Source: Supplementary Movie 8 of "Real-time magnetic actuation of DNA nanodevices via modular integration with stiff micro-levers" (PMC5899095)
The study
The authors build nanoscale devices from folded DNA (a rod, a rotor and a hinge), extend them with stiff, micron-long DNA lever arms, attach a magnetic bead, and test how the assemblies behave in external magnetic fields. There are no cells; everything is purified DNA in a flow channel on a coated glass coverslip.

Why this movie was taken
It is one of two example movies of the hinge assembly under a changing field. The hinge has two arms joined along one edge by flexible single-stranded DNA, each extended by a lever arm. The bottom arm is fixed to the coverslip by biotin-streptavidin; the top arm is free and carries a 1 µm superparamagnetic bead at its end. A 40 Oe in-plane field repeats a sequence: one full turn counter-clockwise, then one clockwise, at 1 Hz. Single-panel TIRF fluorescence, shown in green; the paper describes Alexa 488 labelling of the DNA structures. Only the scale bar (1 µm) is labelled in the frames. Frame interval is not stated and no clock is shown.

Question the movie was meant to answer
How, if at all, do the arms of the hinge assembly move relative to each other while the field direction changes?

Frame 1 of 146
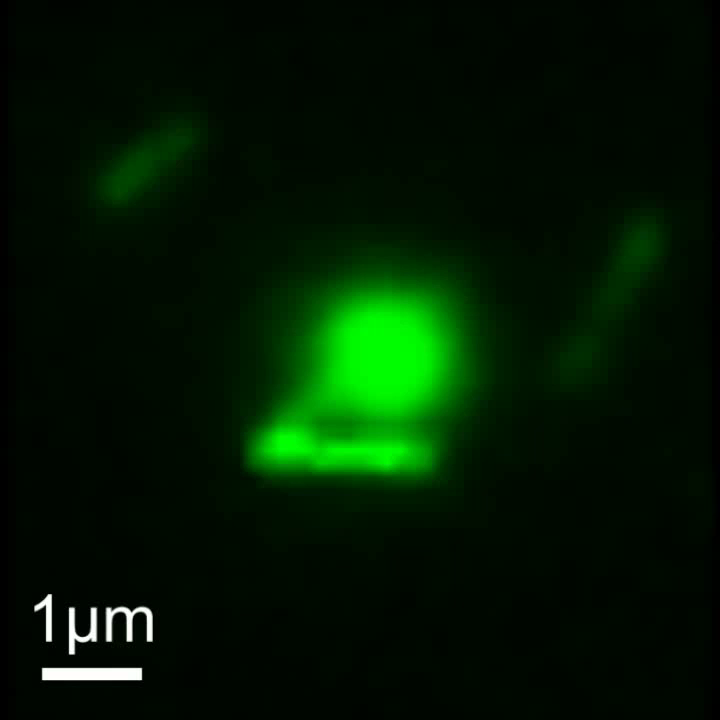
The device is a DNA hinge: two stiff origami arms joined along one edge by flexible single-stranded DNA, which should let them swing open and closed while restricting other motions. Micron-long levers make the nanoscale joint angle visible, and biotin-streptavidin holds the bottom arm to the coverslip. The bead on the free arm supplies the torque: a superparamagnetic bead with a preferred magnetic axis tends to turn with an in-plane field, dragging its arm around the joint. One full field turn each way at 1 Hz will test how far the arm follows, and whether the joint's limits, or contact between the bead and the fixed arm, stop it.

In this frame the hinge is partly open, at roughly 40°. The Alexa 488-labelled bottom arm is a straight, sharp bar just under 2 µm long, as expected for DNA lying flat on the glass. The vertex is probably the bright spot near one end of it, where the two arms' signals overlap. From there the top arm runs as a faint, short stretch into the bead's glow, which spreads wider than 1 µm and hides the arm's tip. Two dimmer rods nearby, probably DNA structures without beads, can serve as references. One frame cannot show the field direction or whether anything is moving.

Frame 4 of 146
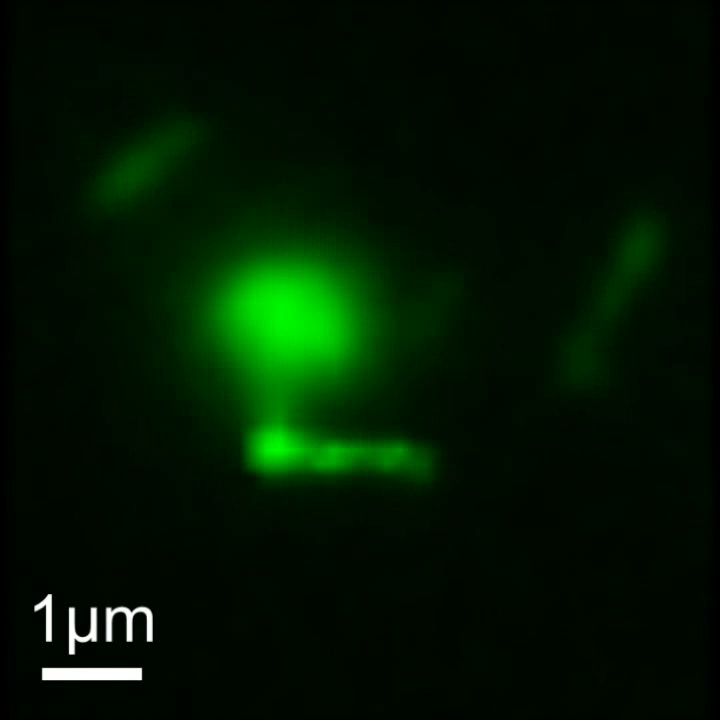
The hinge opens: the free arm swings counter-clockwise around the joint, from about 40° to roughly 85°, while the bottom arm and the two neighbouring rods stay in place. The bead hardly moves at first, then advances about 15° and nearly 30° in successive frames, so the swing is speeding up. The direction fits the counter-clockwise turn of the field, with magnetic torque on the bead probably dragging the arm, although the field itself cannot be seen and a single swing could not rule out thermal motion. The slow start might mean that torque on the bead was small until the field had turned far enough ahead of it.

The bead's centre stays about 1.3–1.5 µm from the bright spot, and the faint arm now rises steeply from it, which supports that spot as the vertex and the lever as stiff. The bead's glow is dimmer, possibly because it lifted slightly in the shallow TIRF field. The fixed arm dims too, mostly because the bead's glow no longer adds to it.

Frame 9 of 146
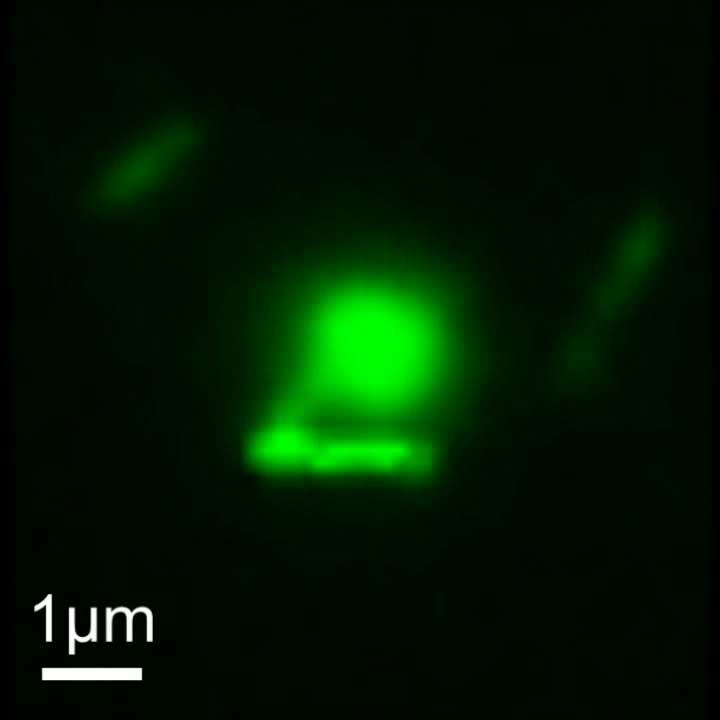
The hinge reaches its widest opening so far, then closes again. The free arm swings on from about 85° to roughly 105°, leaning past perpendicular, then turns clockwise through about 97° and 72° to about 45°, near its starting angle. The bead stays about 1.4 µm from the vertex while the bottom arm and neighbouring rods stay put, so this is rotation about the joint by a stiff lever. This smooth, fast out-and-back swing makes thermal motion less likely as its cause.

The arm does not visibly rest at its widest angle: the second frame there is an exact repeat of the first, so the turnaround is sharp at this sampling. An arm pressed against a stop would be expected to wait there while the field kept pushing, so a field reversal probably turned it back. Closing need not require reversal, though: if the arm is blocked while the field keeps turning, a bead with a two-way magnetic axis could be pulled backwards once the field leads by more than 90°. The unseen field leaves this open. The fixed arm brightens mostly because the bead's glow returns over it.

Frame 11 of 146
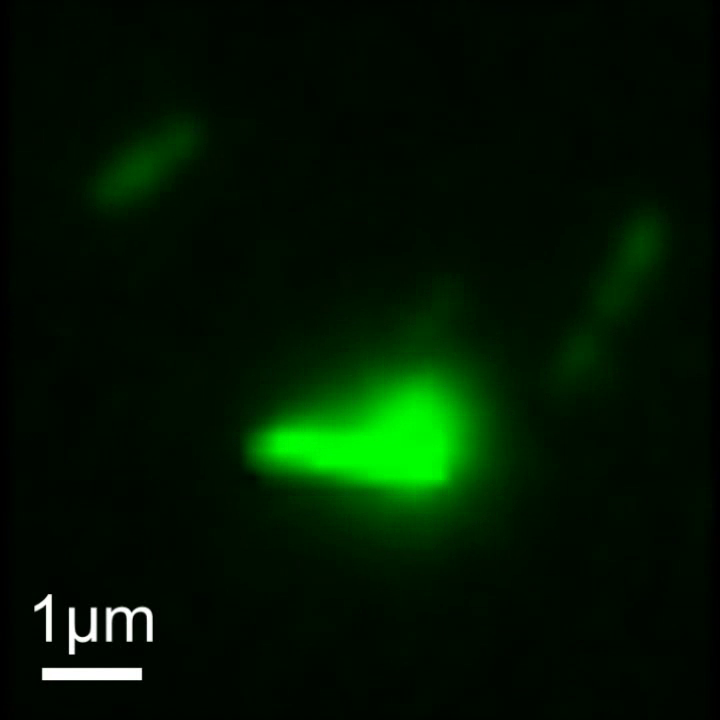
The hinge keeps closing until it is almost shut. The free arm turns clockwise past its starting angle, from about 45° to roughly 25° and then to within about 10° of the fixed arm. The bead stays about 1.3–1.4 µm from the vertex, so the stiff lever is still pivoting rather than bending, and the two arms' signals now merge into a narrow wedge. The fixed arm and neighbouring rods hold their positions.

The joint passes freely through the angle at which the movie began, so that resting angle was not a closed stop. The bead's centre comes so close to the fixed arm's line that the 1 µm bead must overlap it in projection. The bead probably rides over the thin DNA bar, so side contact has not stopped it yet. Closing slows slightly, from about 27° per frame earlier to nearer 20°, perhaps from contact or weaker torque, though glow blurs the angle. Field reversal and backward slip both still fit.

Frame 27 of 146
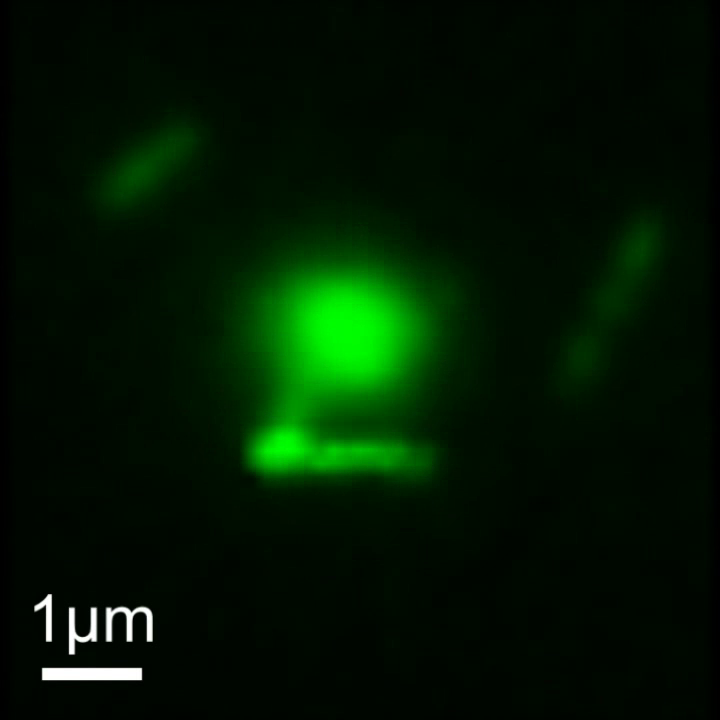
The hinge finishes closing, dwells almost shut, then opens again in two stages. The free arm hovers near 10°, sinks to about 3–5° of the fixed arm, stays there briefly, then swings counter-clockwise through about 20° to 40–45°. There it nearly stalls for three successive distinct images before moving on to about 60°. It never appears on the far side of the fixed arm, so the joint probably has a closed stop near 0°. Because the bead sits across the fixed arm's line, arm-on-arm contact or the joint itself is likelier than side contact by the bead. A pause in the torque during field reversal could look similar.

The bead returns about 1.3–1.4 µm from the vertex, and the faint lever reappears between them, so the closure is reversible and the lever stays stiff. The stall falls near the angle at which the arm sat when the movie began, and the closing swing showed no such pause. Opening and closing are therefore not mirror images. Possible reasons include drag or sticking near the glass, or a bead whose preferred axis has to catch up with the field before torque rises. The field remains unseen, so none of these can be chosen.

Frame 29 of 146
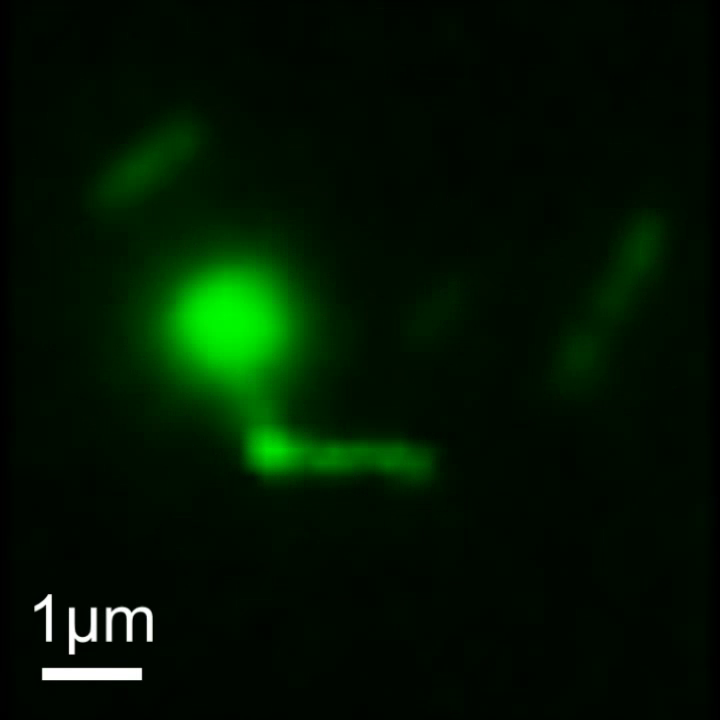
The hinge opens wide again: the free arm swings counter-clockwise from nearly 60° to about 95°, then slows to reach roughly 105°. That is close to the widest angle of the first opening, which could mean an open limit in this device, or a similar field sequence returning the arm to the same place. In the study's companion hinge movie, under a hand-turned field, the free arm swings out to about 180°, so this design need not stop near 105°. The slowing, from about 36° to roughly 14° between frames, suits an arm nearing a limit, but weakening torque or a field about to reverse would look much the same.

The bead stays about 1.3–1.4 µm from the vertex, and the faint lever now leans away from the fixed arm, still straight as far as the glow shows, so the stiff lever is still pivoting about an anchored joint. The bead dims and blurs during the fast step, then partly recovers, as expected from motion blur or brief lifting.

Coming after the stall near 45°, this opening step is faster than any closing step so far, so a fast closing swing is not in itself a sign of backward slip.

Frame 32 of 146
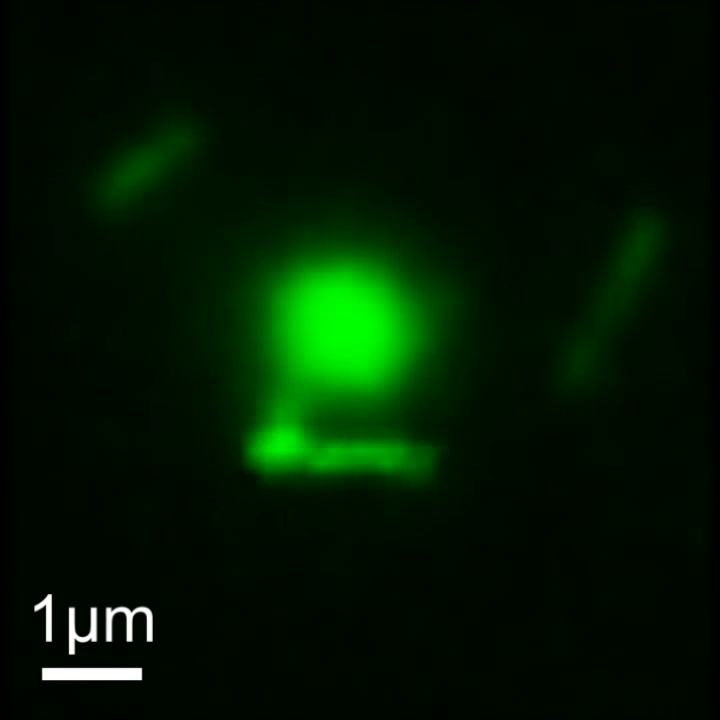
The hinge turns back from its widest opening and starts a second closing. The free arm swings clockwise from about 105° to roughly 90°, then faster to about 60°, while the bottom arm and neighbouring rods stay put. The bead remains about 1.4 µm from the vertex, so the arm is still rotating about the joint.

Turning back near 105° for the second time, 24 frames after the first, makes a chance thermal swing unlikely. Again the arm is at its widest in only one distinct image and leaves at once, by about 20° and then nearly 30°. A hard stop under a field that kept turning should have held it longer, so a field that reverses at the same point each time is the simpler reading. Reversal and backward slip of a blocked arm still cannot be told apart directly.

The visible base of the lever now rises more steeply than the line to the bead's centre. The lever could be flexing slightly as the bead leads, but blur during this fast step or an off-centre bead attachment could look the same.

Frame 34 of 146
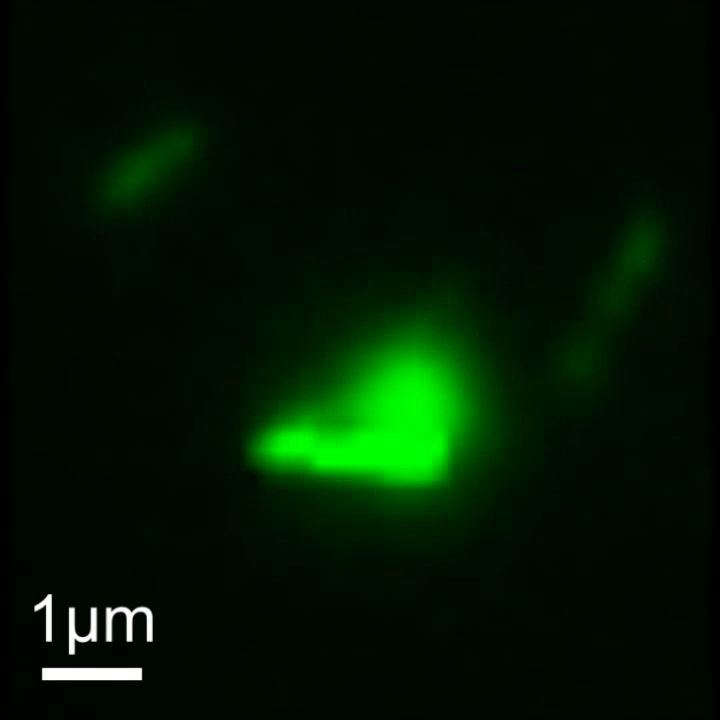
The hinge keeps closing. The free arm turns clockwise from about 60° through roughly 40° to near 20° of the fixed arm, with the bead still about 1.3–1.4 µm from the vertex, so the stiff lever is again pivoting about its anchored joint.

The arm's step shrinks gently, from about 27° before to 23° and then 20°, close to the mild slowing at similar angles in the first closing. This repetition makes the slowing more likely to be a property of the device and its driving cycle than chance. Magnetic torque probably falls as the bead's axis approaches the field direction, while joint resistance or drag near the glass could add to it. The arm again passes through 40–45° without the pause seen there during opening. The bead's glow now merges with the fixed arm, which brightens and leaves the last angle uncertain by several degrees.

Any flexing of the lever is hard to judge here, because the glow hides its base. Field reversal and backward slip still both fit.

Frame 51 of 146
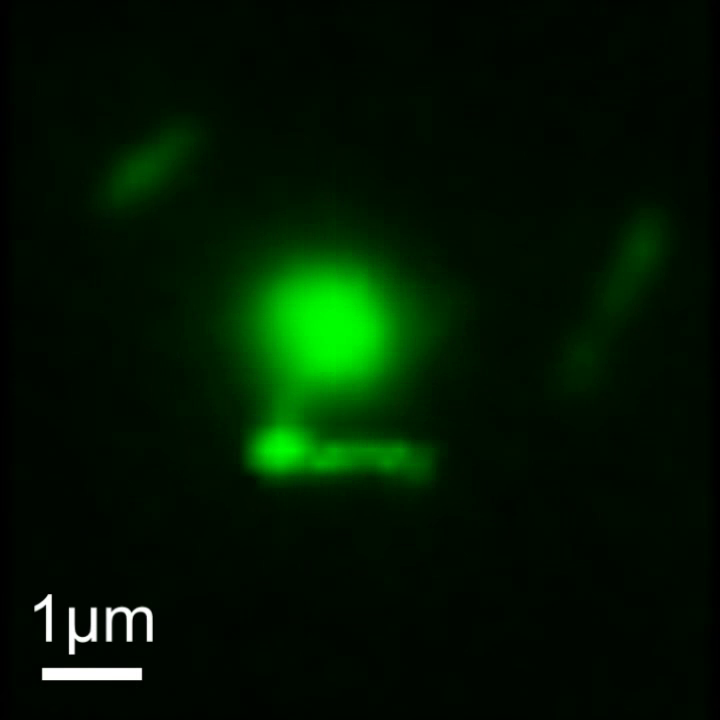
The hinge completes its second closing, dwells almost shut and starts a third opening. The free arm eases clockwise to roughly 10°, then lies within about 5° of the fixed arm before turning counter-clockwise to 25–30°. It stalls there for three distinct images, then swings through about 45° to near 70°. The bead stays about 1.3–1.4 µm from the vertex, so the arm is still pivoting about its anchored joint.

The bead's centre reaches the fixed arm's line without clearly passing it, as in the first closing, so a closed stop near 0° looks more secure. Opening again happens in two stages, a slow rise with a stall and then a fast swing, and a similar angle recurs about 24 frames after the last opening. That regular rhythm suggests driving by the repeating field rather than thermal motion. The stall comes at a lower angle than last time, so it is probably not a fixed catch in the joint.

The lever's base again rises more steeply than the line to the bead. Because this now occurs during opening as well as closing, it is not simply the bead leading the lever. Off-centre bead attachment, flexing or glow could each contribute. Reversal and backward slip remain unresolved.

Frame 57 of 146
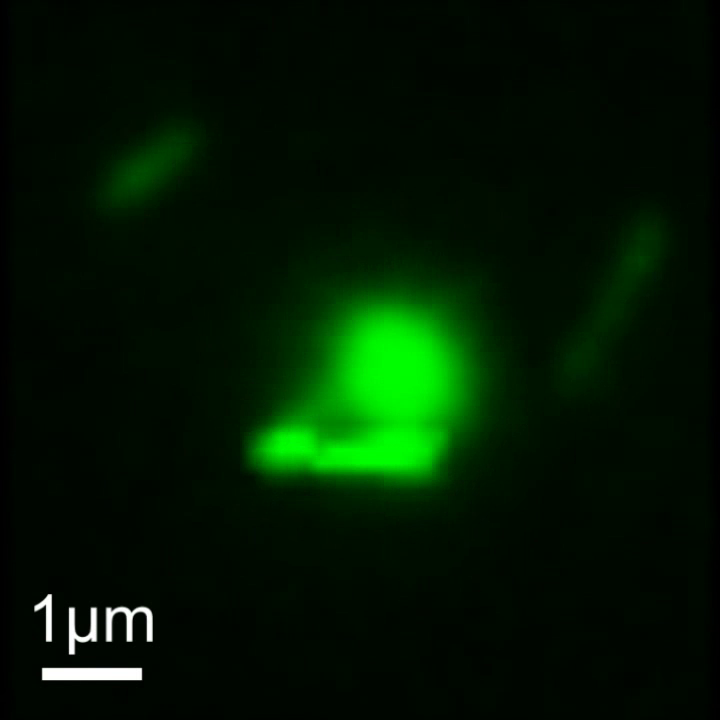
The hinge finishes its third opening and begins its third closing. The free arm swings counter-clockwise from near 70° to about 95°, slows to roughly 100°, then turns back through about 76° and 59° to near 35°. The bead stays about 1.3–1.4 µm from the vertex while the fixed arm and neighbouring rods hold still, so the stiff lever is still pivoting about its anchored joint.

Three turnarounds near 100–105°, each 24 frames after the last, make magnetic driving hard to doubt. Each time the arm is at its widest in only one distinct image, in contrast with the long dwell at the closed end. A stop explains the closed end better than the open one, where the arm probably turns because the field reverses. The field is unseen, so backward slip is not excluded.

The bead is again dimmer when wide open, even as the arm slows, which favours slight lifting out of the shallow TIRF field over motion blur. The lever's base lines up with the bead there but rises more steeply at 60–70°, so a fixed off-centre attachment alone may not explain the mismatch; slight flexing or glow could contribute.

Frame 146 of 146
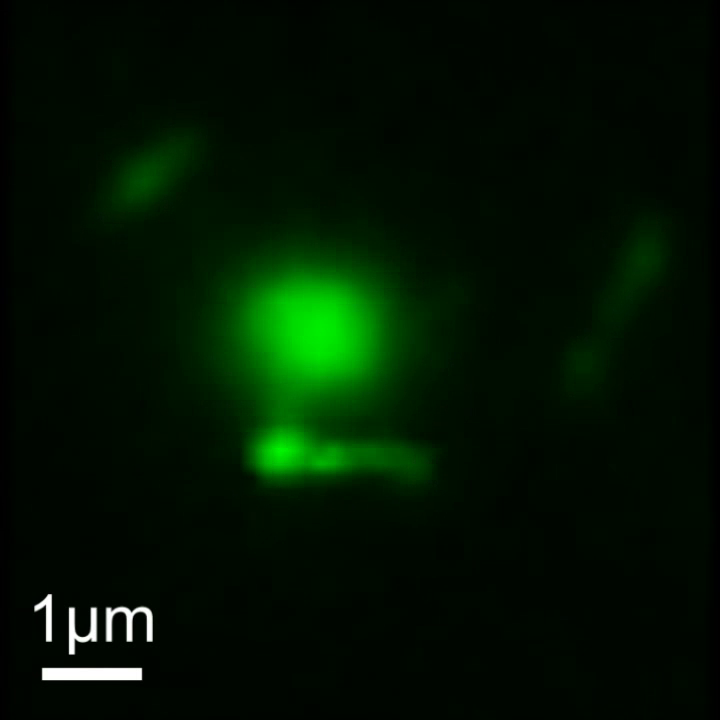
The hinge is still intact and working at the end of the movie. After finishing its third closing, the free arm opens and shuts three more times, reaching about 100° (frame 76), 105° (frame 100) and 100° (frame 124). It returns to within a few degrees of the fixed arm each time, and in the last frame it is opening again, from about 50° to 75°. The wide openings still come about 24 frames apart. The bead stays about 1.3–1.4 µm from the joint and the bottom arm stays anchored, so neither the flexible single-stranded DNA joint nor the biotin-streptavidin attachment has visibly failed.

Each cycle keeps the same shape: a dwell near 0–15°, a slow rise or stall at about 25–45°, a fast swing open, and an immediate return. No step exceeds about 36°. Small reopenings to about 15° interrupt the shut phase in places. At its most closed the bead's centre lies within 0.1 µm of the fixed arm's line and never swings through to the far side, which again supports a closed stop. The open turning angle varies by several degrees and has no dwell.

The lever's base again rises more steeply than the line to the bead, so this mismatch recurs with angle; flexing, bead attachment and glow all remain possible. The fixed arm is roughly a quarter dimmer than at the same arm angle early on, probably partly from bleaching, while the neighbouring rods have barely faded.

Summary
The device is a DNA origami hinge whose flexible single-stranded DNA joint lets one stiff lever swing while biotin-streptavidin holds the other to the glass. Magnetic torque on the bead most likely drives the free arm. Starting near 40° (frame 1), the arm opened to about 105° (frame 5), closed to within 10° (frame 11) and then to about 3–5°. It repeated this open-and-shut swing through the whole movie, with wide openings of about 95–110° near frames 5, 29, 53, 76, 100 and 124, and was opening again through 75° at frame 146. The regular spacing of about 24 frames argues against thermal motion. Each opening was two-stage, with a slow rise or stall at about 25–45° before a fast swing, whereas closing ran straight through. The bead stayed about 1.3–1.4 µm from the joint, so the lever pivoted as a nearly rigid body while the fixed arm and neighbouring rods held still. Joint and anchor stayed visibly intact. Every sixth frame repeats the one before it, so 24 frames hold about 20 distinct images, and no clock gives seconds.

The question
The movie answers this largely. The arms clearly move relative to each other: the free arm repeatedly opens and closes in the plane of the glass, between almost 0° and about 105°, and never follows the field through a full turn. Frames 1, 11, 29 and 51 show the range, and frames 5–11, 29–34 and 51–57 show the reversals. A closed stop near 0° is well supported: the arm dwells there in every cycle and never clearly passes the fixed arm. An open stop near 105° is not shown. The arm turns back at once, at an angle that varies by several degrees, and another hinge in the study's companion movie opens to about 180° under a hand-turned field. The arm probably turns back because the field reverses, but the field is not visible, so backward slip of the bead cannot be excluded.

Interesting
1. One swing probably takes one full pair of field turns. If 20 distinct images span the 2 s sequence, the camera ran near 10 images per second; the study's rotor movies, driven at 1 Hz, show roughly 11–13 distinct images per turn, which makes one swing per single turn unlikely. The field would then turn about 36° per image, and no arm step exceeds that, as expected of an arm that follows a reversing field and waits at its closed stop. This is an inference; recording field angle with each frame would test it.

2. The arm stalls at about 25–45° while opening but not while closing. Sticking near the glass, or the bead's magnetic axis catching up with the field, could cause it. The stall angle varies, so a fixed catch in the joint is unlikely. Repeating the cycle at several field speeds would help separate these.

3. The bead dims whenever the arm is wide open, which could mean a tilted joint lifts it from the glass. I am moderately unsure, because the fixed arm's light overlaps the bead when closed. Three-dimensional bead tracking would test this.

4. The fixed arm's far tip dips by less than 0.1 µm whenever the bead's glow is away, from frame 4 to the end. It looks straight in frame 1 only because the glow covers it, so the bend is probably a lasting feature of the arm rather than a tip working loose.

